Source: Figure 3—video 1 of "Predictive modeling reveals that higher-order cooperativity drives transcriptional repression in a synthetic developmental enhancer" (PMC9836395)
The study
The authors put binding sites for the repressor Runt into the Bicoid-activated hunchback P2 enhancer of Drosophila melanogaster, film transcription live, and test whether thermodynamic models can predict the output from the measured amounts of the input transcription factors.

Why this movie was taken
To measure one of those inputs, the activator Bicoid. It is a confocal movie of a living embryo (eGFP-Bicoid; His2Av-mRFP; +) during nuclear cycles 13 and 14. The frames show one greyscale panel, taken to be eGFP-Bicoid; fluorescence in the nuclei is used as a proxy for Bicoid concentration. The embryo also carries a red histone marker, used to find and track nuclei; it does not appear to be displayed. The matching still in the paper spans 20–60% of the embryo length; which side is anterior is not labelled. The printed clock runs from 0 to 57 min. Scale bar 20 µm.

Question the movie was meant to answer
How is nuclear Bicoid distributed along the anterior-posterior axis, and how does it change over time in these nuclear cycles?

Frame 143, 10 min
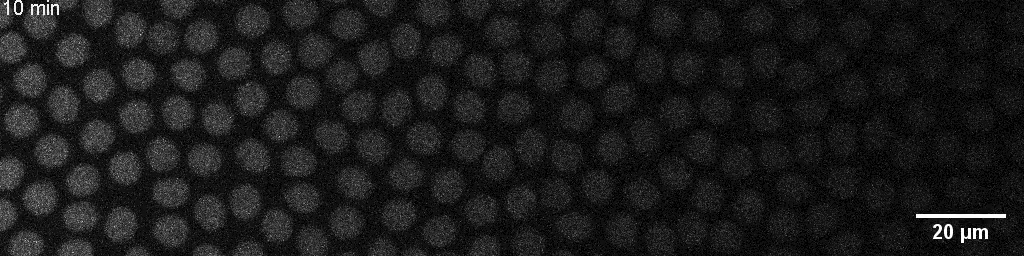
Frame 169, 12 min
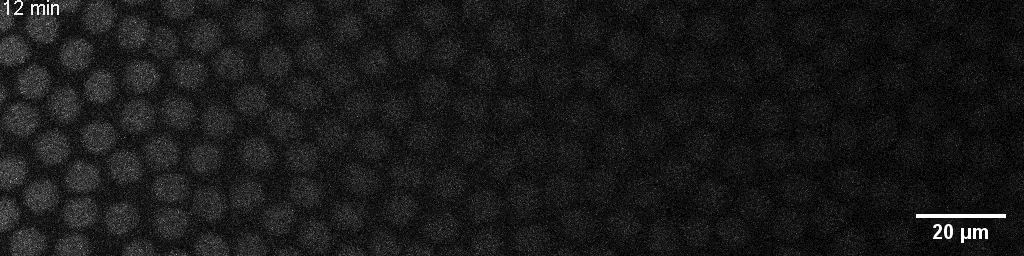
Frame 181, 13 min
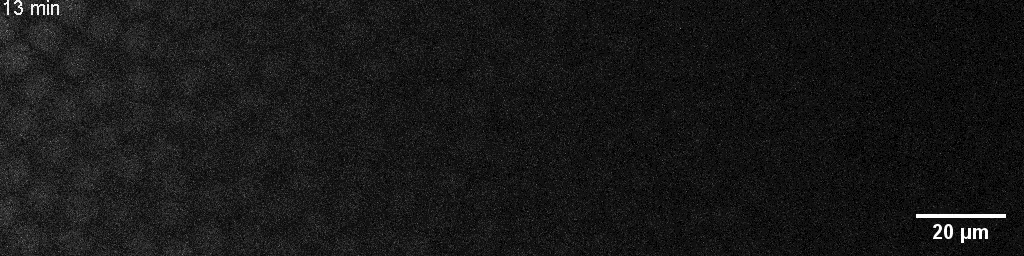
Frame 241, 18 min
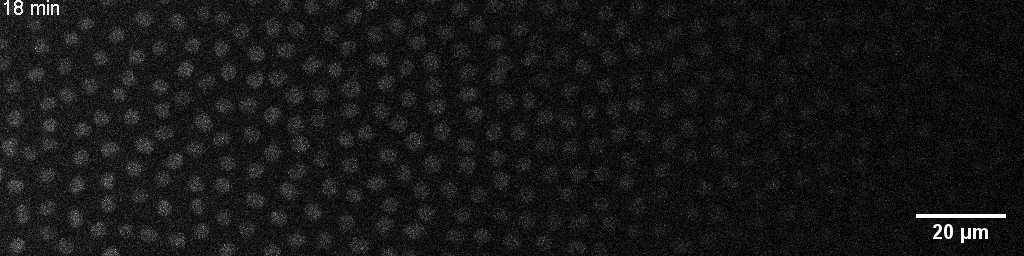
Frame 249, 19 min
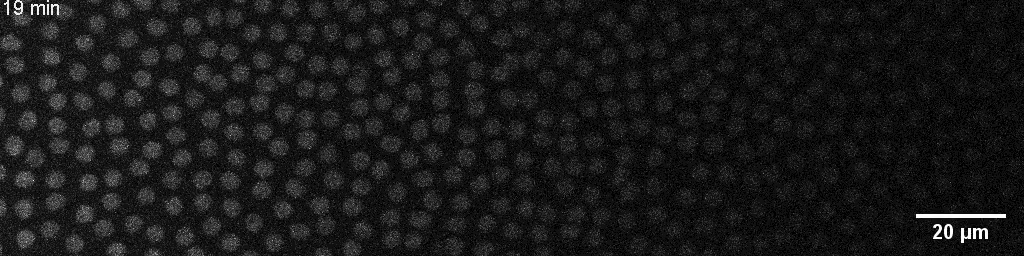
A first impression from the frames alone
Bicoid release and re-entry both start near mid-field, away from the Bicoid-rich anterior. At 12 min the mid-field nuclei have lost more of their own contrast than those on either side. At 13 min only anterior remnants remain. At 17 min small daughter nuclei reappear around mid-field while the anterior is still blank. The earlier notes measured lags of roughly 20-30 s at both ends. A detection limit would favour the anterior at re-entry, so it cannot produce this order. A mitotic wave fits, but the notes cite waves usually starting near the poles, so an origin inside a 20-60% field is unexpected. It also makes the activator input to hunchback P2 start and stop by a clock whose spatial order differs from the gradient.

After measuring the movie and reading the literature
Nuclei re-take Bicoid mid-field first, following a mitotic wave
In one filmed fly embryo, nuclei in the middle of the strip lost and regained the activator Bicoid about 35 seconds before those at either edge, most likely because the division reached them first as a wave and not because of how much Bicoid they held.

Not testable here: histone timing, whole-embryo views and replicate Bicoid embryos. The mitotic cause is therefore inferred and the place where the wave began is not located.

What is seen. Between cycles 13 and 14 of the one Bicoid embryo, nuclei lose Bicoid and daughters regain it. The movie holds 175 distinct images, one per about 19.5 s. Scored against its own interphase contrast, each bin loses half its signal earliest near mid-field, with both edges about 35 s later; recovery repeats the V with lags of 35 and 34 s. Frame 233 shows daughters mid-field and blank edges, and the early daughters are larger. A simulated simultaneous recovery gives less than 1 s of bias. The first reader's observation is confirmed.

What it most likely means. Exit and re-entry profiles correlate at 0.91 and the dark interval is 311 +/- 5 s over 16 bins, as expected if envelope breakdown and reformation follow one clock. A two-sided front fits with 2-3 s error, a single planar wave or synchrony with 11-12 s. Bicoid dose runs one way along the field and does not predict a V. Curvature does not predict that the same embryo, entering cycle 13, shows a flat left half and a 54 s lag at the right.

What went against a stronger reading. The V has a broad floor, and a source 20-200 um to the side of the strip fits as well as one inside. The small order across the strip height is below one sample. So an origin inside the field, the surprising part of the original interpretation, is undecided.

Other movies. The full V repeats in 0 of 2. In the MS2 embryo reporter restart is earliest in bins 3-4 and 80 s later at the anterior edge, but shut-off is posterior-first, and its posterior lag may reflect low Bicoid. In the Runt embryo the posterior side leads and the anterior cannot be timed. The anterior edge was not first in 2 of 2 timeable embryos.

Prior work. The source paper does not report or plot this in its text or in Figure 3 and supplements 1, 2, 3 and 7. PMC6221364 already says that waves shift Bicoid re-entry and corrects for it. What is left is an unusual spatial order in one embryo: a new case of a known kind.

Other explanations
1. Focus or embryo curvature, about 4%. Against: the same mount shows a different order at entry into cycle 13 and the dark gap is constant; nuclei are larger, not only brighter, where early. Not tested with z-stacks.
2. Detection limit or display scaling, about 1%. Against: each bin is scaled to itself; simulated simultaneous recovery gives less than 1 s of bias.
3. Bicoid-dependent transport, about 2%. Against: Bicoid falls one way along the field but timing is V-shaped.
4. Repeated frames or scan order, under 1%: lags show as graded change over several distinct images.
5. Wave from one pole crossing the strip: rejected for this event (planar fit error 11-12 s against 2-3 s). A front arriving from another side of the embryo is NOT excluded, about 45%; it is still a mitotic wave and would remove the claim of an origin in the strip.
6. Laser or mounting effect on the imaged region: untested, a few per cent; no such field-centred order at exit in the other two movies.

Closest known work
Nearest: PMC6221364 (opened). It states that nuclei divide in waves, usually from the poles, that anterior nuclei may start earlier through earlier decondensation or earlier Bicoid re-entry, and realigns each nucleus by its birth time. Same: Bicoid re-entry is expected to follow the mitotic wave. Differs: pole-led; here mid-field leads in one embryo. That difference is all that is left as new.
PMC8975551 (opened): same correction, anterior first.
PMC3813724 (opened): constant-speed fronts from near both poles that need not start together; cites a 5 min mitosis in cycle 13, close to the 311 s gap. Fronts converge there.
PMC8641897 (opened): waves usually from both poles, lead varies -3 to 3 min, single waves in a few embryos, density 22-42% lower near poles. No mid-embryo origin in the passages read.
PMC7738189 (opened): same group's eGFP-Bicoid data aligned at anaphase; no wave found in passages searched.
PMC3616919 (abstract only): waves initiate at the poles.
Deneke, Vergassola and Di Talia papers seen only as references, not opened; they may report off-pole origins.

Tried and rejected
First contrast measure was contaminated by the scale bar in the last bins; redone. The printed clock spoils the top-left cell in a check, ignored. A claim that the front speed near the vertex favours a source in the strip was withdrawn after fits with the source at 0-200 um gave similar errors. A claim covering all three embryos was cut to two, as the Runt anterior is too dim. A density cause was not tested and is not claimed. Edge speeds of about 2.5-2.7 um/s are apparent; true speed depends on the unknown source position (0.8-3.0 um/s in the fits). Literature search limited to open-access papers.

